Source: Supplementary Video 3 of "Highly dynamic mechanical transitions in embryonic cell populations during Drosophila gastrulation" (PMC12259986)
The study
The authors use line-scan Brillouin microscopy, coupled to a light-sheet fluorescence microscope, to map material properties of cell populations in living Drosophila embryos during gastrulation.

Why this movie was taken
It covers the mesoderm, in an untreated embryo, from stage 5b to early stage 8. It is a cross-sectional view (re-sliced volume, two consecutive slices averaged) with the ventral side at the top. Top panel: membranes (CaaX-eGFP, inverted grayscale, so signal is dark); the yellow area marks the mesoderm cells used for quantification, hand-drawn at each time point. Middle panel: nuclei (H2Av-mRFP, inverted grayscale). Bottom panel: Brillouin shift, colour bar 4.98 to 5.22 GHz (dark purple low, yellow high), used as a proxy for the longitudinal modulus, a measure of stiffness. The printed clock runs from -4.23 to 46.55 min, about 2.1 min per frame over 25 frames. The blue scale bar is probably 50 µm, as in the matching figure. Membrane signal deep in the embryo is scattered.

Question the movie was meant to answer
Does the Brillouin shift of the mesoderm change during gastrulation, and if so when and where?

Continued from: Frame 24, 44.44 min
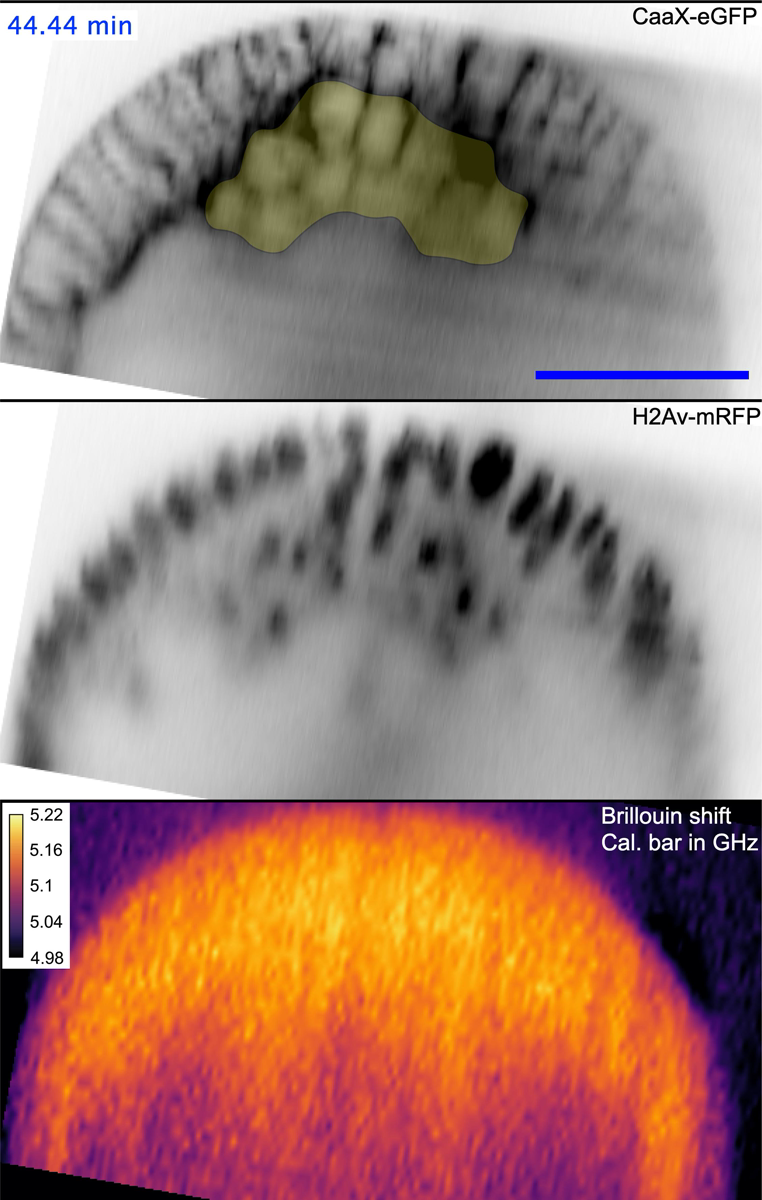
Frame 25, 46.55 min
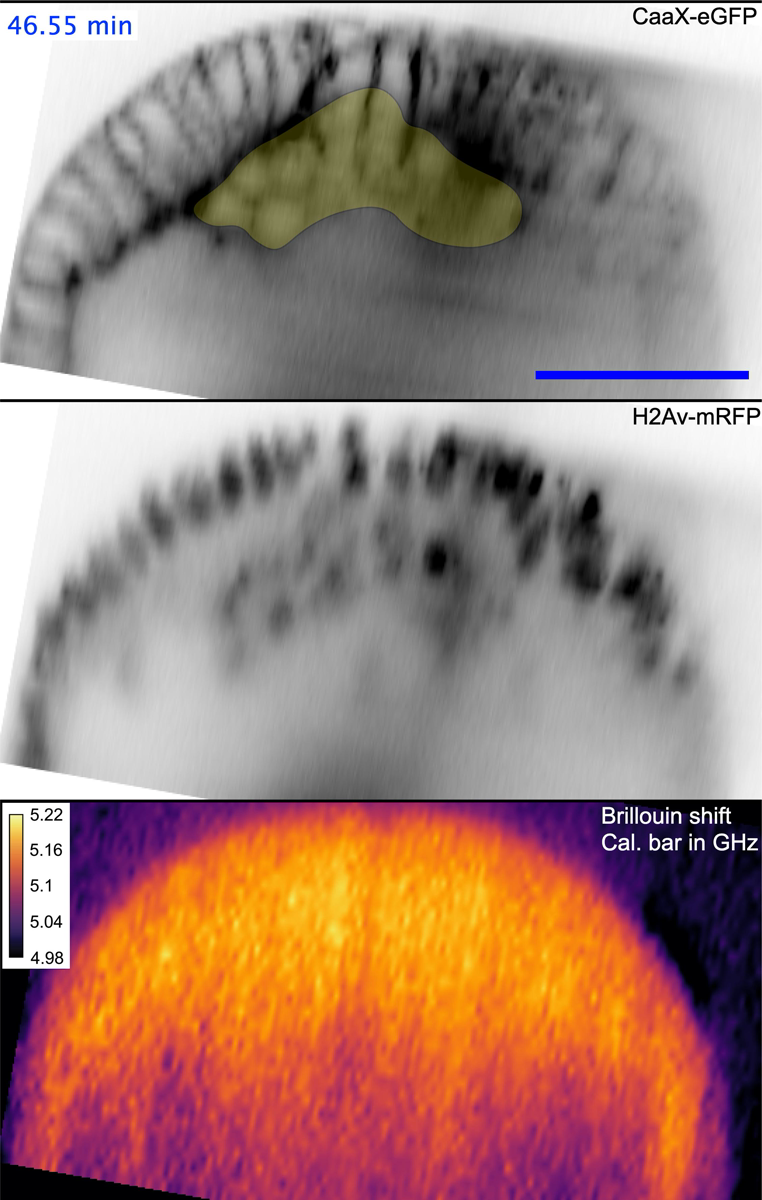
The mesoderm settles further into a thin layer against the ectoderm, late in its transition from folded epithelium to loosely ordered cells. The marked region thins only by 1–2 µm at the midline but tapers strongly at its sides, losing about a sixth of its area while its width hardly changes (about 77 µm). Part of this is smoother outlining, so lateral spreading is still not shown.

Most mesodermal H2Av-mRFP nuclei are faint and scattered. One compact, intense body persists near its previous position, while the other nearby is no longer evident. This fits condensed chromatin but shows no division. In the ectoderm on that side, a large intense nucleus gives way to smaller bodies and membranes look more broken up; mitosis or cells moving through the section during germband extension could explain this.

The Brillouin shift stays broadly high across ventral ectoderm and superficial mesoderm, without a renewed mesodermal peak. Overall, the movie supports transient mesodermal stiffening, rising with constriction and folding and falling after its peak late in folding, with depth and tissue overlap limiting the late readings.

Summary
The ventral mesoderm folds inward by changing cell shape and then loses its epithelial order. In other work, Twist and Snail drive this through apical actomyosin, which is not imaged here. At −4.23 min the mesoderm is a smooth layer of columnar cells with apical nuclei. Its cells lengthen by 2.12 min, partly as cellularization finishes. By 8.47 min their apices have pinched together, their bases have broadened and midline nuclei have sunk, all before deep folding. A notch appears at 12.70 min. Between 14.81 and 23.28 min the constricted apices are carried about 35 µm inward while midline cells probably shorten. The surface notch is gone by 21.16 min, and at 25.39 min the mesoderm is a closed bulb beneath a midline seam. From about 30 min the bulb collapses, its apical cluster breaks up and its nuclei scatter, consistent with an epithelial–mesenchymal transition. By 46.55 min a loose layer lies against the ectoderm; clear lateral spreading is not shown.

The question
Yes: the mesoderm's Brillouin shift rises transiently. It starts with the same subnuclear band of high shift as the flanks (−4.23 min). By 8.47 min the shift has risen around the midline, mainly in the apical half of the cells. Read from the colour scale, the mean of the marked mesoderm climbs about 12 MHz, from 5.159 to 5.171 GHz at 12.70 min, and the midline region climbs nearly 20 MHz, peaking at 16.93 min. The decline begins by 19.05 min, while cells are still invaginating, and the mean is back at its starting level by 25.39 min; no renewed mesodermal peak follows. The flanks show no such rise. An earlier study found a similar transient increase of 10–20 MHz in the mesoderm from the onset of apical constriction until invagination was complete (PMC10172129). The rise is clear; the fall is less certain because it is greatest deep in the bulb, and later the highest values lie mostly in overlying ectoderm. This is one embryo with hand-drawn outlines, and density, refractive index and optical distortion could also contribute to the shift.

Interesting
1. From 8.47 to 16.93 min more than half of the highest midline shifts lie in the nucleus-free cytoplasm that opens between the constricted apices and the sunken nuclei, not just at the apices. In a companion embryo of this study, apical myosin and F-actin form a much more compact midline patch than the high-shift zone, and the authors report that lipid droplets do not coincide with it. They propose microtubule reorganisation as the cause. I am confident of the location, but only moderately that microtubules are responsible, because this movie does not label them. Measuring the shift while acutely depolymerising microtubules, with constriction otherwise intact, would test it.

2. Midline nuclei form a V by 6.35 min, before any notch. Apical contraction probably pushes cytoplasm and nuclei basally. I am confident of the order, less so of the cause. Cytoplasmic tracer beads, and optogenetic inhibition of Rho signalling, would separate passive flow from active nuclear transport.

3. CaaX-eGFP becomes dense where ectodermal bases meet the mesoderm's shoulders, on both sides by 19.05 min, and grows and remains there later. Ectodermal bases may be crowded, or membrane may be folded or protruding at a contact site. Lipid droplets also gather at these shoulders in another embryo of the study, which favours crowded bases. The accumulation is clear, but scattering prevents me from choosing. Mosaic membrane labelling with electron microscopy would distinguish these, and FGF-receptor mutants would test a role in mesoderm attachment.

